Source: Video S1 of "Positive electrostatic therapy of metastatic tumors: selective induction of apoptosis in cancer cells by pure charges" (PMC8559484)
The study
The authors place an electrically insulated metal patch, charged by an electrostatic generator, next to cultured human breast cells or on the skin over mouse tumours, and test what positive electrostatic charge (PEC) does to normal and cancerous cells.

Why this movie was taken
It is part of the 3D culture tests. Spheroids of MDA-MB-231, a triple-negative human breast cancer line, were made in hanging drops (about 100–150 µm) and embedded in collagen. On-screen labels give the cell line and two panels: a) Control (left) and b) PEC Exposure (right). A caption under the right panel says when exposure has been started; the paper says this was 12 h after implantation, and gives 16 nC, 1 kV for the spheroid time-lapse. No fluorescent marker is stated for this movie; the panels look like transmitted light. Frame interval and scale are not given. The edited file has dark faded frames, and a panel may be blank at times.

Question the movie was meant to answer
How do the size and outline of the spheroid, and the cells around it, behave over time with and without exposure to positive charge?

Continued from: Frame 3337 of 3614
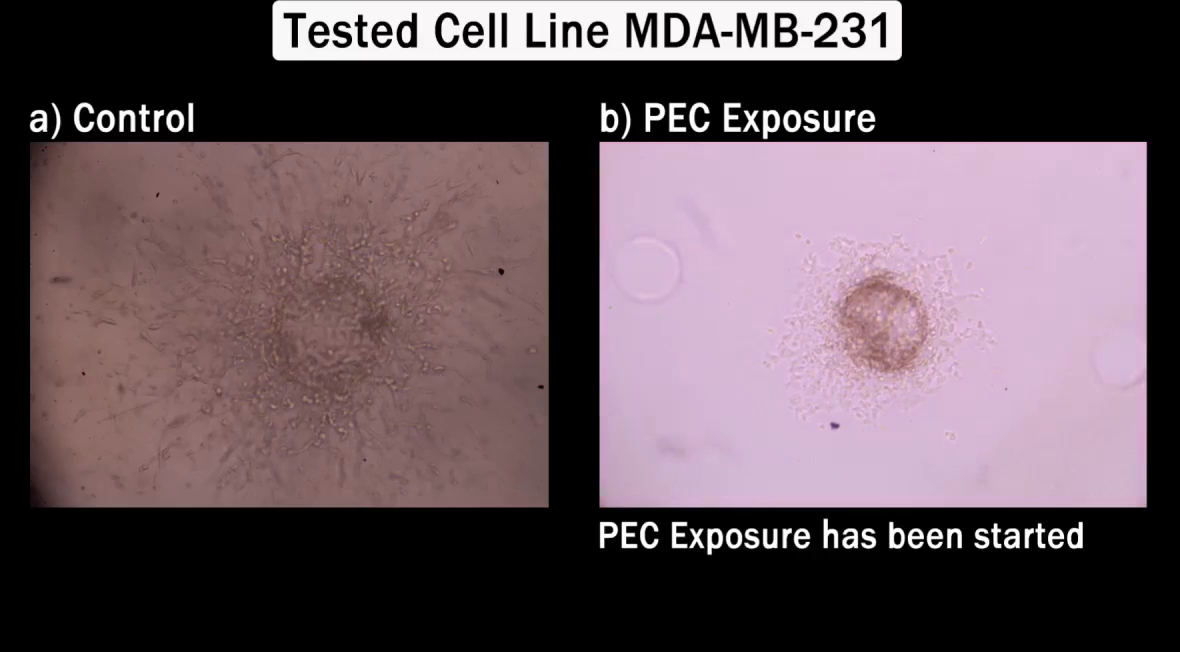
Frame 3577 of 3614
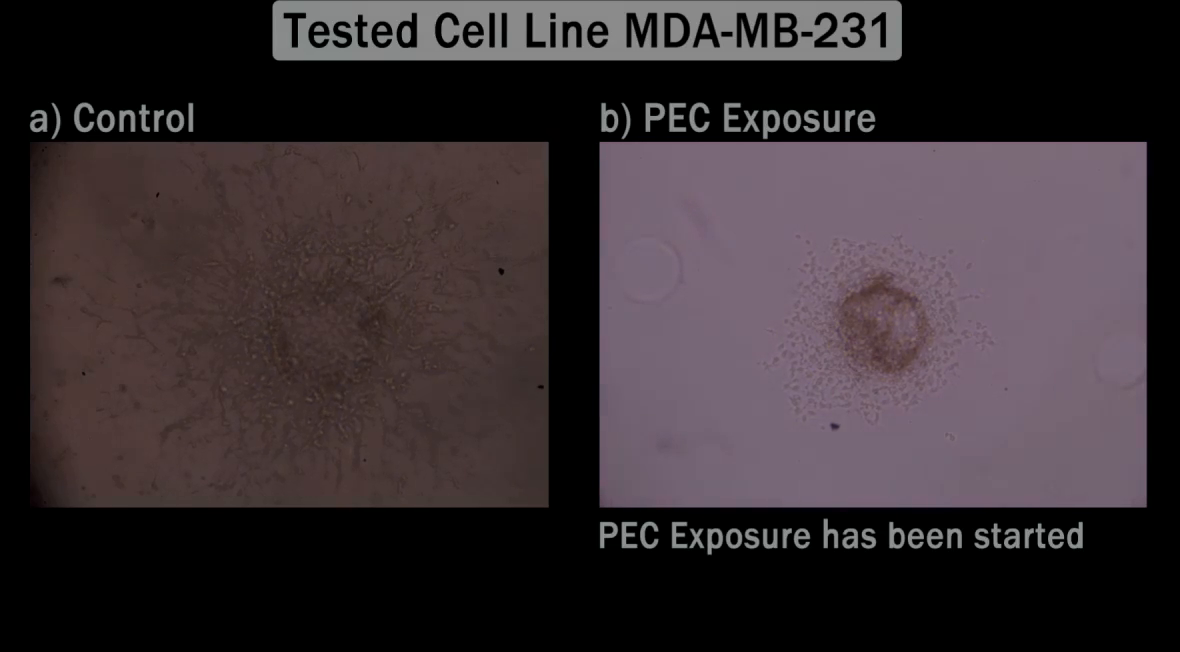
The PEC spheroid's cells come to an almost complete standstill. Its halo is now a field of short, rounded or slightly angular bodies that keep the same positions until the film fades, and even the texture within the ball stays fixed. The bodies gain contrast while the nearby speck does not sharpen, so cell condensation is possible, though a focus difference at their depth is not excluded. The ball keeps its closed outline and neither shrinks nor falls apart.

The control shows what active cells look like in the same film: strands and rounded bodies still shift, and the front moves farther on the side away from the PEC panel, toward the edge of the field. The core remains a blurred ring around a paler centre.

Charge did not abolish invasion, since the PEC halo grew after exposure was announced. The sequence is growth, then rounding, then near-immobility, which fits late loss of adhesion, actin failure or death. A single pair of spheroids, with the PEC one already behind before exposure, cannot assign this to charge.

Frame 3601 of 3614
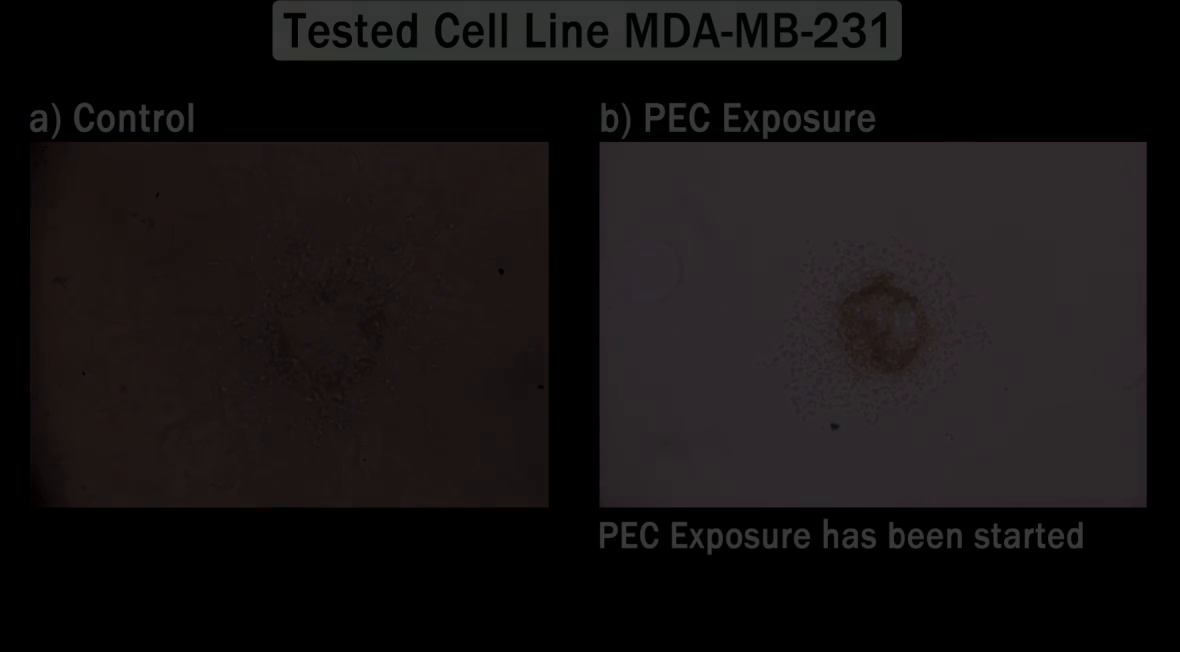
Neither spheroid visibly changes in these last moments. The PEC ball keeps its closed outline and paler interior, and the bodies around it hold their positions. The control's outer strands disappear only as the film fades to black, so this is not retraction.

The final arrangement still matters. Much of the PEC halo consists of short, discrete bodies, so it probably contains many whole cells that left the ball. Some of them were seen as elongated cells first, so they did not simply fail to elongate: they migrated, then rounded and stopped. The control cells instead keep long, wavy strands much farther into the collagen. Lost adhesion, failed actin dynamics or death could explain the PEC outcome. Their fixed positions say nothing for adhesion, because collagen can hold rounded, inactive or dead cells, and nothing here reports adhesion or viability.

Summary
MDA-MB-231 cells in a spheroid are held together by contacts with their neighbours, but collagen lets outer cells leave. In other work the collagen receptor integrin α2β1 supports this migration, and the cells move out largely one by one (PMC12869615); no molecule is visible here. The control loosened first: by frame 513 its edge had widened into a radial fringe. Its cells then kept advancing through the 24 h, 48 h and 72 h labels (frames 904, 1807, 2703), reaching about five times the ball's starting radius, while the core became a blurred ring around a paler centre.

The PEC spheroid was slower from the start, with only short projections when exposure was announced at the 24 h label. Its cells nevertheless kept invading for more than a day and sent out elongated single cells. From about frame 2300 the isolated cells drew in their processes and rounded up one by one. The halo stopped at about two and a half starting radii, and by frame 2809 onward its cells hardly moved, while many outer control cells still did. It ended as short, almost motionless bodies around a closed ball. Focus and lighting limit finer readings of the halo, but not this loss of movement.

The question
The movie answers this well as description. The control loses its sharp outline and its cells spread far into the collagen; the PEC ball keeps nearly its original size and closed outline inside a smaller halo (frames 945, 1945, 2969, 3601). Invasion was not abolished, because the halo grew from frame 945 to about 2220. It was followed by rounding and near-arrest (frames 2300–3550) that the control did not share. This fits an effect of charge that takes more than a day to show. It cannot prove it: the PEC spheroid lagged before the caption, there is one pair, scale and panel timing are unknown, and the 24 h label conflicts with the reported 12 h start. In the study's companion film of MCF-7 spheroids, the PEC spheroid spread at least as far as its control, so exposure does not suppress outward spread in every spheroid.

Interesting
1. Escaped PEC cells elongate, then round and stop (frames 2017–2906). They change at different times and stay round for many hours, so neither focus nor division explains it well. Lost adhesion, actin failure or death could. The group reports a raised Bax/Bcl2 ratio in exposed malignant cells (PMC10616960), which would fit death, but no viability is shown here. I am confident of the rounding and stillness, not of the cause. A viability dye, caspase and actin reporters, and switching the charge off to look for recovery would test it.

2. The PEC spheroid lagged before announced exposure (frames 513–904). Tighter aggregation, different collagen or an earlier real start of exposure could explain this; if playback is even, 12 h falls near frame 450. I am confident of the lag, not its cause. Matched spheroids with an uncharged patch, a logged start time and collagen imaging would test it.

3. Both interiors become paler (frames 1945–3601), and the PEC ball's internal texture also becomes nearly fixed. Cells may leave the core, rearrange or die, and shape or focus could mimic the paling. I am moderately sure of the paling, unsure of its meaning. Nuclear-labelled light-sheet imaging with death, hypoxia and division markers could separate these.

